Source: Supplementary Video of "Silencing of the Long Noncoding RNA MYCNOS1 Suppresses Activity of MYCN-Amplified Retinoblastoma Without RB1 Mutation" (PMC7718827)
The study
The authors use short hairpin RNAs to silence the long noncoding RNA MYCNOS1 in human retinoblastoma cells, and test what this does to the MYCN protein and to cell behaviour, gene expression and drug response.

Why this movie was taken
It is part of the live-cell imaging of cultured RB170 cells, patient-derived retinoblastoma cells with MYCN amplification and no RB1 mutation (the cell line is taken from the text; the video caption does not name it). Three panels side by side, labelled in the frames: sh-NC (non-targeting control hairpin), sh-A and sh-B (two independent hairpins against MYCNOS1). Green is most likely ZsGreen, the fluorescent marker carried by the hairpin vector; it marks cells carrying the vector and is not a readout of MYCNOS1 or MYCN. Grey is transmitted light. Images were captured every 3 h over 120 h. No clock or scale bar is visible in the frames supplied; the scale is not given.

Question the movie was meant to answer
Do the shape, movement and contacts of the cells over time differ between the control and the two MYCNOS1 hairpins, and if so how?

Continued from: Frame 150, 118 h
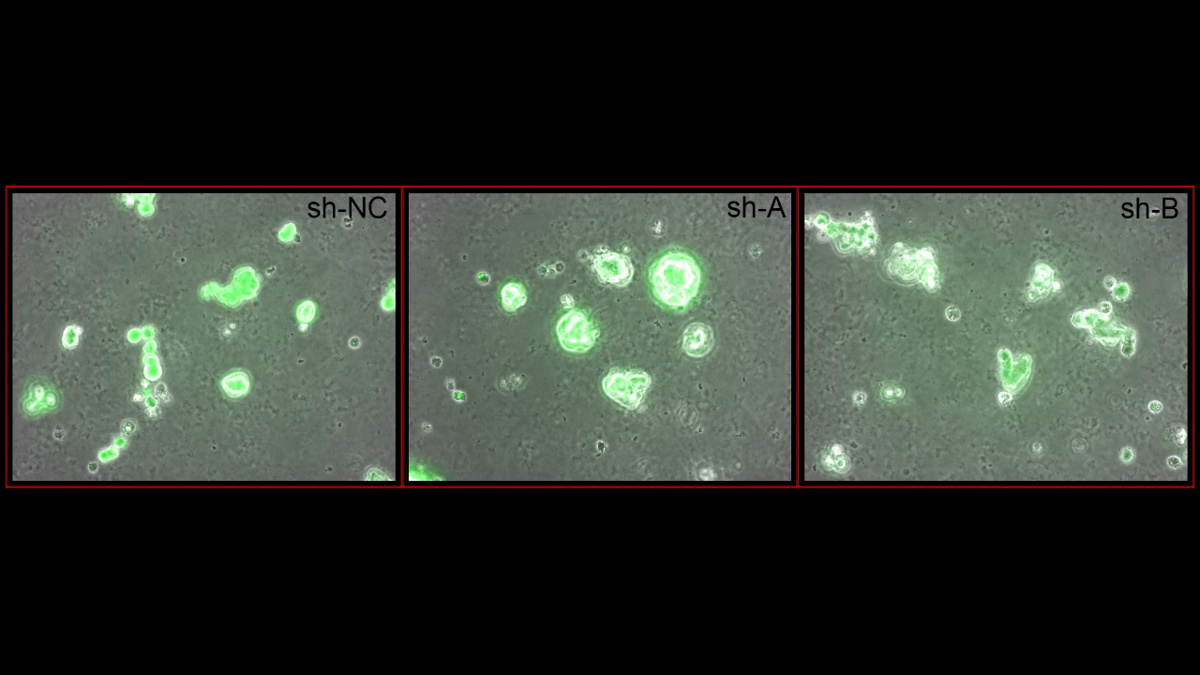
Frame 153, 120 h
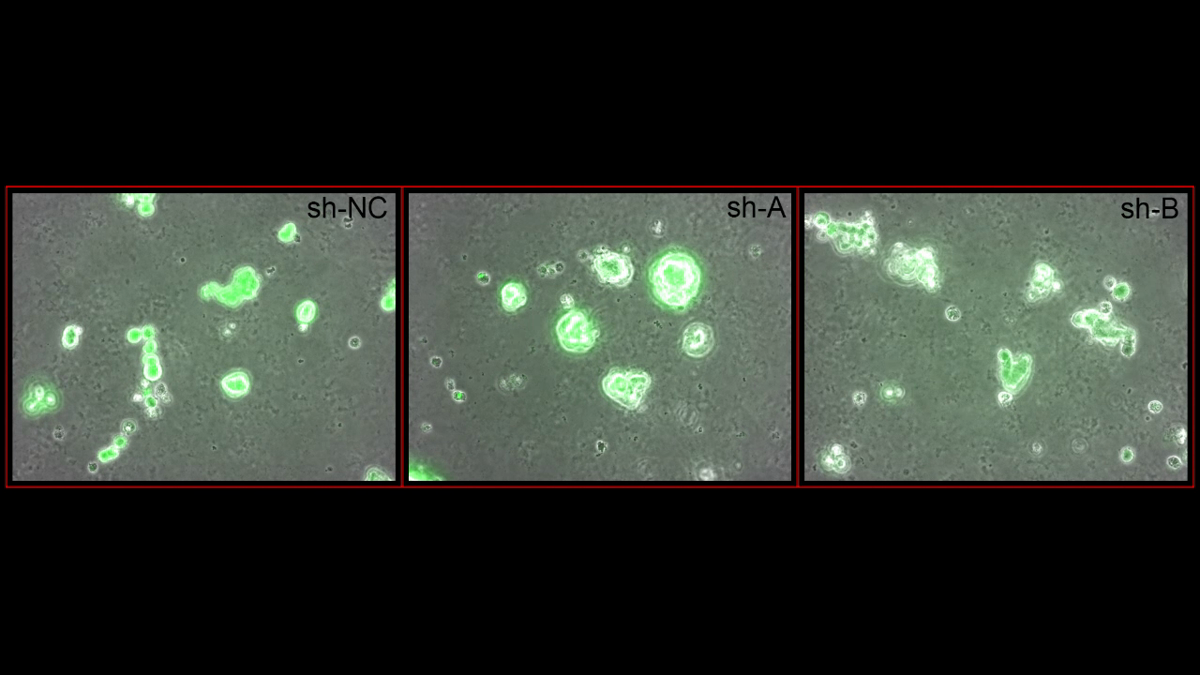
No population visibly changes here. Even free cells and loose remnants, which drifted between earlier captures, keep the same outline and position, so this is probably the last captured image held on screen rather than cells that have stopped moving. It says nothing about whether the clusters have stabilised.

As an end state, the control keeps chains and doublets of distinct round cells beside a few compact bodies. sh-A cells are gathered mainly into rounded, spheroid-like clusters, one of them deeply lobed, and sh-B cells into ragged or V-shaped groups. No flat, spread cells appear in any field, consistent with cell-cell adhesion generally outweighing substrate grip, though sh-A's earlier protrusions show that grip can be transient. The two hairpins differ from each other as well as from the control, so starting density, focus or chance encounters could explain the contrast; a MYCNOS1 effect would need replicate fields and measured knockdown.

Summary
These MYCN-amplified retinoblastoma cells behave as loosely anchored tumour cells: cell-cell adhesion (probably cadherin-based) and cortical tension generally outweigh substrate grip. At 0 h all three populations are mostly round singles, pairs and short chains. By 4-11 h contacts tighten in control and sh-A. Singles become doublets, probably by division, in the control (11 and 16 h, with one daughter dividing again at about 56 h) and in sh-B (18 and 25 h). Many bodies then enlarge into multicellular clusters by proliferation and joining; sh-A clusters join at about 33-36 h and 49-58 h, then mostly round up, reversibly. One sh-A cell or group travels at 13-37 h, extends and withdraws long processes at 70-94 h, and rounds by 99 h. sh-B groups loosen into lobed chains from 70 to 88 h, and two join by 99 h. Cells swell and burst or collapse in every population. At 120 h the control keeps chains and doublets beside compact bodies, sh-A has mainly rounded clusters, and sh-B ragged or V-shaped ones. The movie holds 51 captures; if they were 3 h apart, all times would run about a quarter longer.

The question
Partly. The fields diverge, but do not show a clear MYCNOS1 effect. At 0 and 28 h shapes look broadly alike. Later the largest sh-A clusters are rounder with merged outlines, the largest sh-B groups are irregular with cells distinct, and the control mixes both. Movement differs too: clusters in sh-A typically shift one to two cell diameters over the movie (joining included) and the travelling cell about three, against roughly half a diameter in the control and sh-B. Long repeated protrusions occur in only one sh-A body. Cell-covered area grows about 1.5-fold in the control and 1.8-fold in both hairpin fields, a crude measure that shows no loss of growth; in other MYCN-amplified tumour cells, silencing MYCNOS-01 lowered MYCN protein and growth (PMC5822637). Chains and clusters also form in another retinoblastoma line (PMC7352646). With one field per condition and hairpins that differ from each other, starting density, focus, clonal variation or off-targets remain possible.

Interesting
1. The mobile sh-A cell or group was joined at 2-6 h by a small spindle-shaped cell, then travelled, and at 70-94 h moved the way its processes pointed. A gripping, migratory cell within the group could pull it; abortive neurite-like growth is the alternative. I am confident of the processes and movement, unsure of identity. Minute-scale imaging with actin and tubulin labels, plus neuronal markers, would test it, counting events in all conditions.

2. Cells swell and fail in all three fields: control cells burst by 6 and 65 h, a vacuolated sh-B cell collapses at 35-37 h, and an sh-A balloon from about 73 h. Two sh-B cells lose most ZsGreen within hours at 46-56 h, one then staying granular and still, so some unchanging singles are probably dead rather than quiescent. Viability dye, a caspase reporter and EdU would separate these and show whether rates differ.

3. sh-A's central cluster carries a pale, ZsGreen-poor body at its edge from about 87 h and releases it at 113 h. It could be a dying cell or a weakly held one; my confidence is low. A live caspase reporter and cadherin staining, with replicate counts, would tell.

